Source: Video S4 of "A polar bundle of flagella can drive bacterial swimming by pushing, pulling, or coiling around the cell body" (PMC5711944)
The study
The authors use high-speed fluorescence microscopy to film the flagella of the soil bacterium Pseudomonas putida, a rod-shaped cell with a tuft of several helical flagella at one pole, and ask how the flagella are arranged and move as cells swim and turn.

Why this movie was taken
It is an example recording of a single swimming cell. The strain is P. putida KT2440 FliC S267C, whose flagellin carries an added cysteine so that the filaments can be stained with Alexa 488 C5-maleimide; it spreads on soft agar like the wild type. Bright signal in this single greyscale panel is the dye. The cell body is often stained too, to a degree that varies from cell to cell. Cells swim in liquid close to the microscope cover slip, imaged in widefield, and the recording was cropped around the swimmer. The movie has 259 frames; its frame rate, time stamps and scale are not given.

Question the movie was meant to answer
Where are the flagella relative to the cell body and to the direction of travel while the cell swims, and what path does it follow?

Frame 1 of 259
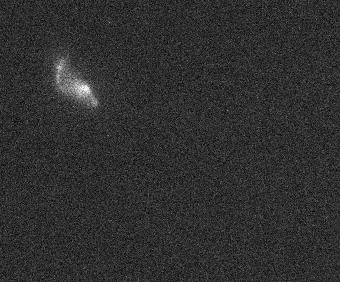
Pseudomonas putida swims with a tuft of helical filaments, each built from flagellin and turned at its base by a rotary motor in the envelope of one cell pole. The motors draw on an ion gradient across the inner membrane, and when the filaments turn together they can form a bundle whose helix converts rotation into thrust, while the body counter-rotates. In polarly flagellated bacteria generally, motors can reverse, so the same tuft might push from behind, pull from in front, or, as known in some species, wrap around the body. Dye on the added FliC cysteines makes the filaments visible, so the movie can test which arrangement accompanies each stretch of the path and each turn.

At this moment the cell carries a stained, curved extension to one side of its brightest, more compact region. That extension is probably part of the flagellar bundle, bent as a helix would be, and the compact region probably includes the body or the flagellated pole, where stain overlaps. Individual filaments are not resolved, and body staining blurs the boundary, so filaments lying along the body cannot be excluded. One frame gives no direction of travel, so pushing, pulling and wrapping all remain open.

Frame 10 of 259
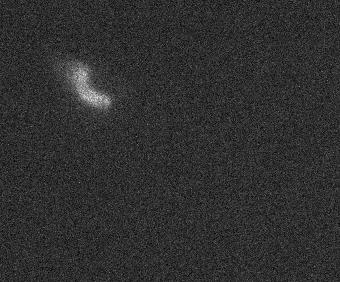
The flagellar bundle is rotating, and the cell is slowly advancing with its tapered end first, away from the end carrying the extension seen earlier. The stained outline passes through a repeating series of bends and returns to nearly the same shape every five to six frames (1, 7 and 12 would be one series; by frame 10 the second cycle is under way), while matching shapes are displaced by only a small fraction of the cell's stained length. This repetition suggests steady motor rotation without a stop or reversal. Bent, stained segments shift toward the rear from frame to frame as the cell moves forward, as a thrust-producing helix would.

The brightest compact region changes place with each phase, so the earlier reading of it as body or flagellated pole is doubtful; it is probably where filaments overlap. Curved signal reaches the leading end and no bare body stands ahead of a separate trailing bundle, which favours wrapping or pulling over simple pushing, but the body's position is still unresolved.

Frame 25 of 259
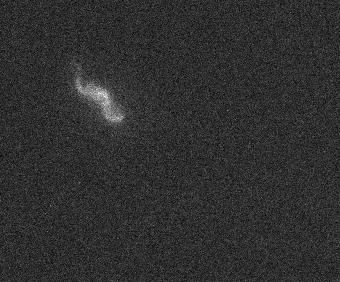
The tuft keeps rotating steadily and drives the cell along a nearly straight path, with no pause, turn or reversal. The roughly six-frame cycle persists: the shape at frame 25 nearly repeats the one two cycles earlier, displaced forward by only about one-sixth of the stained length. This small advance per cycle is expected at this scale, where a helix slips greatly through viscous water.

The arrangement is becoming clearer. A thin, wavy strand, probably the free ends of the filaments, swings behind the cell, while the broader front contains brighter curves over a dimmer, rounded area that is probably the stained body. The bends in this front portion pass through it in sequence, each point reaching its sideways extreme later than the point ahead of it. A rigid wobbling body would instead swing as one piece, so filaments probably coil around the body from the leading pole. No bundle projects ahead, weakening the pulling option I left open; the filament bases themselves are unresolved.

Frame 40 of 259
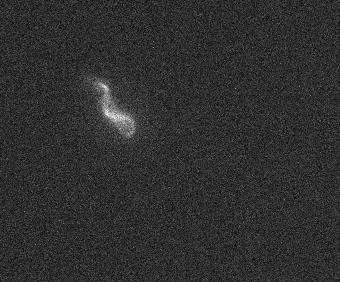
The motors keep the tuft turning and the cell swims on with the same end leading, advancing by about a quarter of its stained length over these 15 frames with no clear turn, stop or reversal. Similar shapes still recur about every six frames, as at frames 25 and 37, so rotation rate shows no obvious change.

The wrapped arrangement gains support. At frames 37 and 40 a dimmer, rounded region, probably the stained body, fills the leading part of the cell, and a brighter strand runs obliquely over or under it and continues into the thin, curved strand behind. That continuity fits filaments anchored at the leading pole, folded back along the body and extending past its rear, where they could screw the cell forward. The anchoring pole is an inference, since the bases remain unresolved; a wobbling body with an overlapping rear bundle is less likely but not excluded. The projection also cannot give the helix's handedness.

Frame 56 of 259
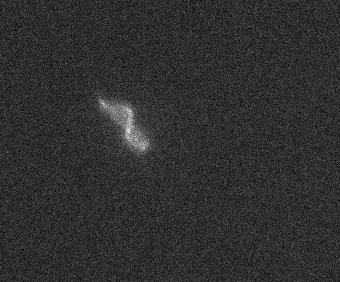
The tuft is still turning steadily and driving the cell forward with the same end leading; the cell covers a little over a quarter of its stained length with no clear turn, pause or reversal. Near-matching shapes recur after five to six frames (43 and 48, 45 and 51), so the motors show no obvious change in speed.

Wrapping is now better supported. By frames 53 and 56 a dim, fairly straight band, probably the stained body, lies along much of the cell, while a brighter strand zigzags from one flank to the other across it, as a helix around a rod would look in projection. Its bends pass rearward from frame 51 to 56, consistent with a coil that screws the cell forward. The body probably takes up about the front two-thirds of the stained length, with filament ends trailing behind its rear. The filament bases remain unresolved, so anchorage at the leading pole is still inferred.

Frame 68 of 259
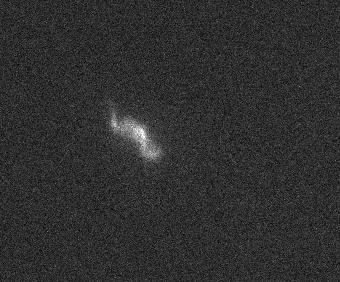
The motors keep turning the tuft and the cell swims on with the same end leading, advancing by about a fifth of its stained length with no turn, stop or reversal. The near-matches at frames 58 and 64, and 60 and 66, preserve the roughly six-frame cycle.

A bend can now be followed along one flank: it lies near the leading end at frame 60, mid-cell at 62, farther back at 64 and in the thin rear strand by 66, when a new bend has appeared near the front. This rearward helical wave fits forward thrust, and its passage through the broad front favours filaments along the body over a purely trailing bundle. Per cycle, the cell gains roughly one-sixth of the spacing between bends on one flank, so slip is large. The unresolved bases still limit this reading.

The thin rear portion at frames 58 and 60 fits filament ends trailing about a third of the stained length behind the body.

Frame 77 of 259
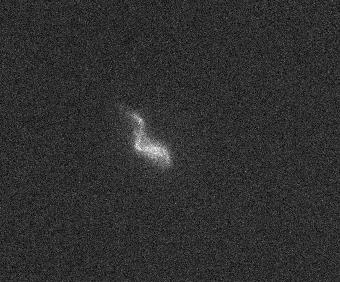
The motors are still turning the tuft steadily, and the cell swims on with the same end leading, gaining about one-seventh of its stained length without a turn, stop or reversal. Three phases of the cycle recur six frames later (68 and 74, 69 and 75, 71 and 77), so the rotation rate has not visibly changed.

The direction of the helical wave is plain here. Across the consecutive frames 73, 74 and 75, one bend steps back along the same flank as the next enters mid-cell.

The rear looks broad at frames 69 and 75 but narrows to a thin strand at 71 and 77, so its dim filling is probably spread or out-of-focus filaments rather than body. The body more likely occupies the consistently stained front. That front also tilts with phase, so body wobble may contribute, but the bends run through it in sequence as filaments wrapped around it would.

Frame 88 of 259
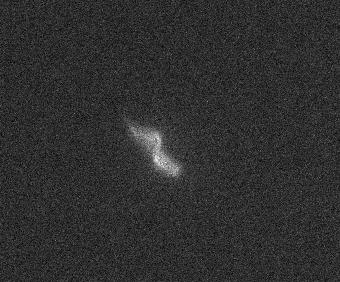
The motors are still turning the tuft steadily, and the cell swims on with the same end leading, gaining about one-sixth of its stained length over these 11 frames without a turn, stop or reversal. The shape at frame 83 repeats that at 77, so the roughly six-frame cycle holds. The helical wave still runs rearward: a bend at the leading end at frame 84 lies farther back at 86 and behind mid-cell by 88.

At frames 81 and 88 the stain narrows to a waist near mid-cell, where it was broad at 79 and 86. A helical strand would do this where it crosses the body's axis, because it then adds nothing to either flank, and would broaden the outline again once it stands out to one side. The waist therefore fits filaments winding over a slender body. Bends arising close to the leading end and moving back through the front support wrapping; a body wobbling ahead of a rear bundle would swing as one piece instead.

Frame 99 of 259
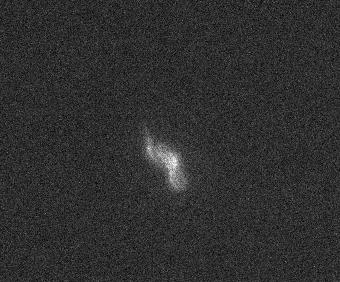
The tuft keeps rotating and the cell swims on with the same end leading, advancing by a little under a fifth of its stained length without a turn, stop or reversal. The shape at frame 93 nearly recurs at 99 and that at 88 at 95, so the motors show no obvious change in speed. One bend sits beside mid-cell at frame 93, nearer the rear at 95 and in the thin strand at 97, while a new bend arches along the leading end at 97 and reaches mid-cell by 99: the helical wave still runs rearward.

At frames 92 and 93 the thin strand leaves one flank of the broad part, as filaments lying along a body and extending past its rear might. The leading end is narrow at 92 and broad at 90 and 93, so its changing breadth probably includes filaments that stand out to one side at some phases and cross the body at others. This favours wrapping, although tilt could contribute and the filament bases remain unresolved.

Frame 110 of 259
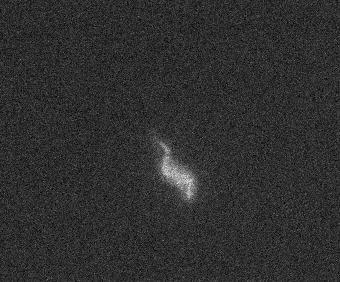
The motors keep turning the tuft at a steady rate and the cell swims on with the same end leading, gaining about one-sixth of its stained length over these 11 frames without a turn, stop or reversal. Close phases recur after five to seven frames (99 with 105 and 106, 103 with 108), as before, and the helical wave still runs rearward: a bend beside mid-cell at frame 99 lies near the thin rear strand by 103, and its successor makes the same passage from 105 to 108.

The front tilts strongly between frames 103 and 105, in the same cycle as the wave. In other swimming bacteria a counter-rotating body usually turns more slowly than its bundle, so front bends locked to the wave are more probably filaments than body wobble alone, which modestly favours wrapping. Near mid-cell, however, frames 103 and 108 show little more than a single narrow strand, so a stained body there is not resolved and the filament bases remain unseen.

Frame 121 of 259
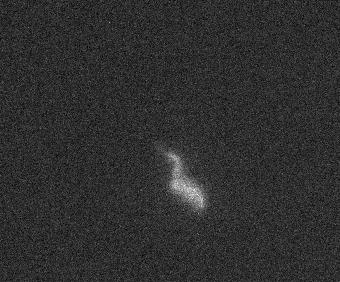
The motors are still turning the tuft steadily, and the cell swims on with the same end leading, gaining about a fifth of its stained length without a turn, stop or reversal. Similar shapes recur after five to six frames (112 and 117, 114 and 119, 115 and 121), so rotation rate shows no obvious change. The helical wave still runs rearward: a bend near the leading end at frame 110 reaches mid-cell by 112 and the rear strand by 114–115, and its successor repeats this passage by 121.

At frames 112 and 121 a brighter strand curves along the edge of the leading end, again favouring filaments that begin near the front and wrap back. At frame 119 dim stain fills a wedge behind mid-cell, probably filaments not tightly bundled, although rotation during the exposure could smear one bundle into such a wedge. The body outline and filament bases remain unresolved.

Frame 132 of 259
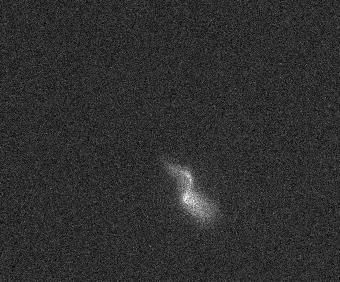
The motors keep the tuft turning steadily and the cell swims on with the same end leading, gaining about a fifth of its stained length without a turn, stop or reversal. The shape at frame 121 returns at 127 and nearly again at 132, so the rotation rate shows no obvious change. The helical wave still runs rearward: one flank's bend lies at mid-cell at frame 123, farther back at 125 and in the rear strand by 127, and its successor repeats much of this passage from 128 to 132.

The front is now more diffuse than the strand behind it. At frames 125 and 132 it forms a dim, blunt region with no distinct strand along its leading edge, probably the stained body with its wrapped filaments out of focus. Single frames therefore show the wrapping less clearly, yet the sideways motion still runs through the front in sequence, reaching the tip first and mid-cell about half a cycle later. A rigid, wobbling body would swing all at once, so filaments along the body still fit better.

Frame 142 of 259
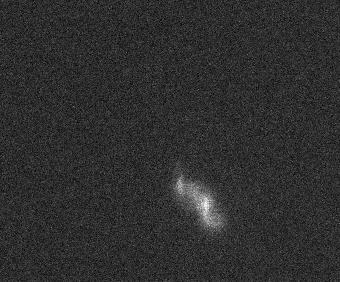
The motors keep the tuft rotating and the cell swims on with the same end leading, gaining about one-sixth of its stained length without a turn, stop or reversal. Matching shapes recur after six to seven frames (132 and 139, 134 and 140, 135 and 142), so within this sampling the motors show no clear slowing. The helical wave still runs rearward: a bend on one flank of the front at frame 134 crosses mid-cell by 137 and lies in the thin rear strand by 139.

The dim, blunt front I described at frame 132 returns at 139 but becomes a narrower, brighter curve at 135 and 142, so it is a phase of rotation rather than a lasting change. Filaments passing through and out of focus around the body probably contribute, though tilt of a stained body could do the same. A bend travelling from the front into the rear strand modestly favours wrapping, but the filament bases remain unresolved.

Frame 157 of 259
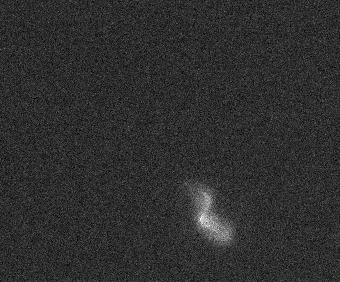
The motors keep turning the tuft steadily and the cell swims on with the same end leading, gaining about a fifth of its stained length without a clear turn, stop or reversal. The shape at frame 149 nearly recurs at 155, and that at 145 returns after two cycles at 157, so the roughly six-frame rhythm holds. The helical wave still runs rearward: one flank's bend moves from mid-cell at frame 145 into the base of the thin rear strand at 147, and its successors repeat this shift from 149 to 152 and from 155 to 157.

At frame 157 the front is a blunt, fairly evenly stained segment joined to the rear strand at a bright kink, and its long axis swings noticeably from 155. In a single frame a short, wobbling body pushed from behind could look like this. Across the interval, though, the leading tip and mid-cell do not swing together; the displacement passes from tip to mid-cell over nearly half a cycle. That delay fits filaments wrapped around the front, here partly out of focus, better than a rigid body.

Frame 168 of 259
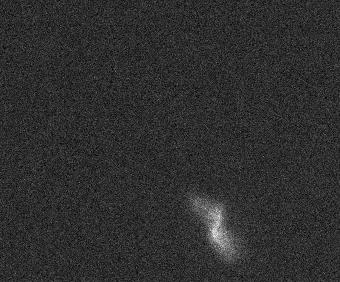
The motors keep turning the tuft steadily, and the cell swims on with the same end leading, gaining about a fifth of its stained length without a turn, stop or reversal. Similar shapes return after five to six frames (157 and 163, 159 and 164, 161 and 166), so the rotation rate has not clearly changed. The helical wave still runs rearward: one flank's bend lies close to the leading end at frame 159, near mid-cell by 161 and in the rear strand by 163–164, while its successor appears near the front at 166 and moves back by 168.

The blunt, evenly stained front I described at frame 157 returns at 163, but at 159 and 166 a bend lies within it, leaving only a short tip ahead. A rigid body alone could not bend there, nor pass the bend steadily backward, so filaments lie along this region, as wrapping requires. The filament bases are still not resolved, so their attachment at the leading pole is inferred.

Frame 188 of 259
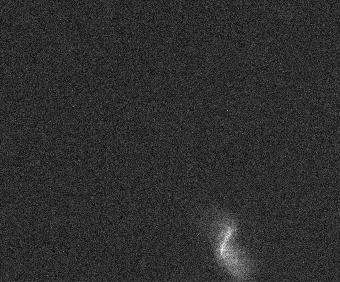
The motors keep turning the tuft and the cell swims on with the same end leading, without a visible turn, stop or reversal. It advances about a third of its stained length in these 20 frames, the same pace as before. Two shapes alternate: a mid-cell oblique strand (168, 175, 181, 188) and separate bright segments fore and aft (171, 178, 185). Each returns after six to seven frames, so rotation is slightly slower than over the previous few intervals. The swimming speed does not fall measurably with it. The helical wave still runs rearward: the strand at mid-cell at frame 175 lies farther back at 176 and 177 and forms the rear segment by 178.

At frame 188 only the mid-cell strand is sharp, while the rear is fainter and more diffuse than at 168. This is probably one in-focus helical turn with the rest defocused. The sideways motion still passes through the front in sequence, as wrapped filaments would make it, but the leading end now reaches the recording's edge.

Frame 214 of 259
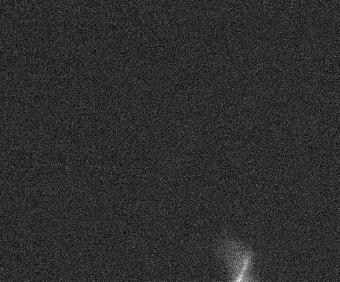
The motors keep turning the tuft and carry the cell out of the recorded area, leading end first, without a visible turn, stop or reversal. The loss of visible stain comes from this exit, not from shed filaments or bleaching.

Each phase of rotation returns after 13 frames (188, 201 and 214; 192 and 205; 197 and 210), which fits two cycles of about 6.5 frames. The slightly slower rhythm noted at frame 188 therefore persists without slowing further. The cell gains roughly two-fifths of its earlier stained length over 26 frames, so thrust continues.

The diffuse, widened rear I saw at frame 188 returns at 201 and 214 but is a compact strand at 197 and 210, so it is a rotation phase, probably filaments turning out of focus, rather than lasting tilt or bundle loosening. With the front leaving the recording, these frames can no longer test whether filaments wrap the body.

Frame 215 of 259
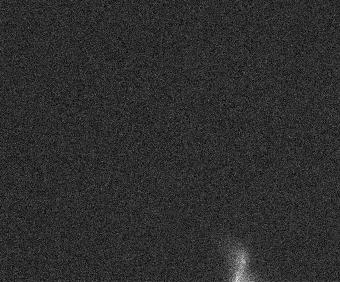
The tuft is still rotating in this single frame step, about one-sixth of a cycle at the 6.5-frame rhythm. The rear filaments, which probably make up most of the stain still inside the recording, change shape accordingly. The sharp oblique strand of frame 214 becomes more upright and slightly less crisp at 215, as its rear end shifts from one flank toward the cell's axis. The diffuse cap beside it narrows at the same time. A helix turning partly through the focal plane would look like this, and the quick narrowing supports my reading that the widened rear is a rotation phase rather than a loosened bundle.

The cell's advance over one frame is too small to separate from this change of shape, so continued forward travel is inferred from the earlier frames. No stop, turn or reversal is evident, but with the front outside the recording, neither wrapping nor the wave's direction can be tested here.

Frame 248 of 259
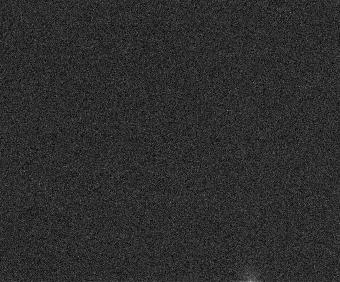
The cell swims almost entirely out of the recorded area with the same end leading. Its trailing filament ends withdraw by about two-thirds of their remaining visible length over these 33 frames, leaving only a faint tip at frame 248. The ends stay close to the line of travel and never come back in, so no turn or sustained reversal is evident.

The filaments still rotate, but more slowly. The bright strand beside one flank at frame 218 returns at 225, seven frames later, and the next match comes only after a further nine; the upright strand at 224 reappears at 233. The rhythm thus lengthens from about 6.5 frames to eight or nine, while the rear withdraws at a similar or only slightly lower pace. Bends in the remaining tail still move rearward (221 to 226), so the sense of rotation has not changed. The motors may be losing torque or working against more drag, but with only filament ends in view a change in how those ends are bundled could also contribute. The exit adds nothing on wrapping.

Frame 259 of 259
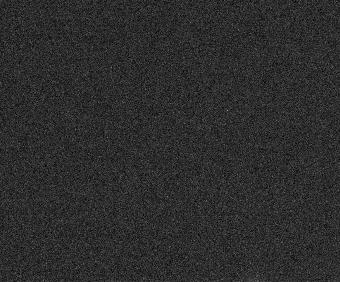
The cell finishes swimming out of the recorded area, still with the same end leading, and by frame 259 only a trace of its trailing filament ends remains. The last stain shrinks from frame 248 to 253, spreads faintly at 255 and shifts slightly to one flank by 257. Filament ends sweeping around the helix axis would do this, but so little signal is left that motor speed can no longer be judged. The stain does not re-enter, so no sustained reversal is evident.

Over the whole recording, the cell makes one uninterrupted run that curves gently in one direction, without an abrupt turn. Its motors turn the tuft with a rhythm of about five and a half to six and a half frames for most of the run, slowing to eight or nine as the cell leaves, and the helical wave runs rearward, as forward thrust requires. Filaments clearly trail behind. The wave also passes in sequence through the front, over a straight, constantly stained core that is probably the body, so the filaments are best read as wrapped around it and trailing past its rear. The filament bases were never resolved.

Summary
Pseudomonas putida* swims by turning a polar tuft of helical FliC filaments with ion-driven rotary motors. Rotation sends bends along the helix, and viscous drag on them yields thrust. Throughout frames 1–168 the cell keeps one end leading, with a strand of filaments trailing behind, at a speed steady to within about a tenth. Similar shapes recur about every six frames, and bends step rearward from frame to frame throughout (for example 73–75), as forward thrust requires. Each cycle advances the cell by only about a sixth of the bend spacing, so the helix slips greatly. The rhythm drifts: about 5.5 frames at the start, near 6.4 around frames 60–105, near 6 until about 165, about 6.5 until 215, then eight to nine as the tail leaves. The front reaches the recording's edge shortly before frame 188, and only a trace of stain remains by 259. No stop, reversal or abrupt turn is visible. The path bends gently and steadily in one direction. Frame rate is unknown, so no absolute speeds follow.

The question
The path is clear: one continuous, gently curving run with the same end leading (frames 1, 68, 121, 168), followed by exit. Filaments trail behind the cell over roughly its last third (71, 77, 121), and no bundle projects ahead. The filaments also lie along the body. Bends begin close to the leading end and pass without a break into the rear strand (60–66, 97–99, 134–139, 159–168), and the sideways motion runs through the front as a travelling wave in every interval until the front leaves. A rigid body wobbling ahead of a rear bundle would swing as one piece. Beneath the moving strand, a straight core of constant stain, probably the body, fills about the front two-thirds. The cell is therefore best read as swimming in wrapped mode, with about one turn of helix around the body. The filament bases are not resolved; that they sit at the leading pole is inferred, in line with other work on this species, where a pulling bundle folds back over the body without the swimming direction changing (PMC13507449) and the motors turn clockwise (PMC9765564). This movie does not show the motors' sense of rotation.

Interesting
First, the heading rotates gradually, by roughly 20–25 degrees between frames 1 and 168. Other bacteria circle near surfaces because body and flagella counter-rotate (PMC4438609), so this may be similar. The bend is fairly certain, its cause a guess. Filming runs at measured heights above the cover slip, sorted by filament arrangement, would test it.

Second, the rotation slows by about a third after frame 215, following smaller drifts earlier in the run. This could mean declining motor torque, perhaps from light damage, or greater drag near glass. The slowing is moderately certain because only the filament ends remain in view; its cause is open. Recordings that keep the whole cell in view, at different light doses and heights, would separate these.

Third, the rear widens and becomes diffuse once per cycle (188, 201, 214), then compacts (197, 210). This is probably filaments turning out of focus, but they could be splaying periodically from the bundle. The recurrence is fairly certain, the cause uncertain. Shorter exposures on two simultaneous focal planes, with a separate membrane dye marking the body, would distinguish them.

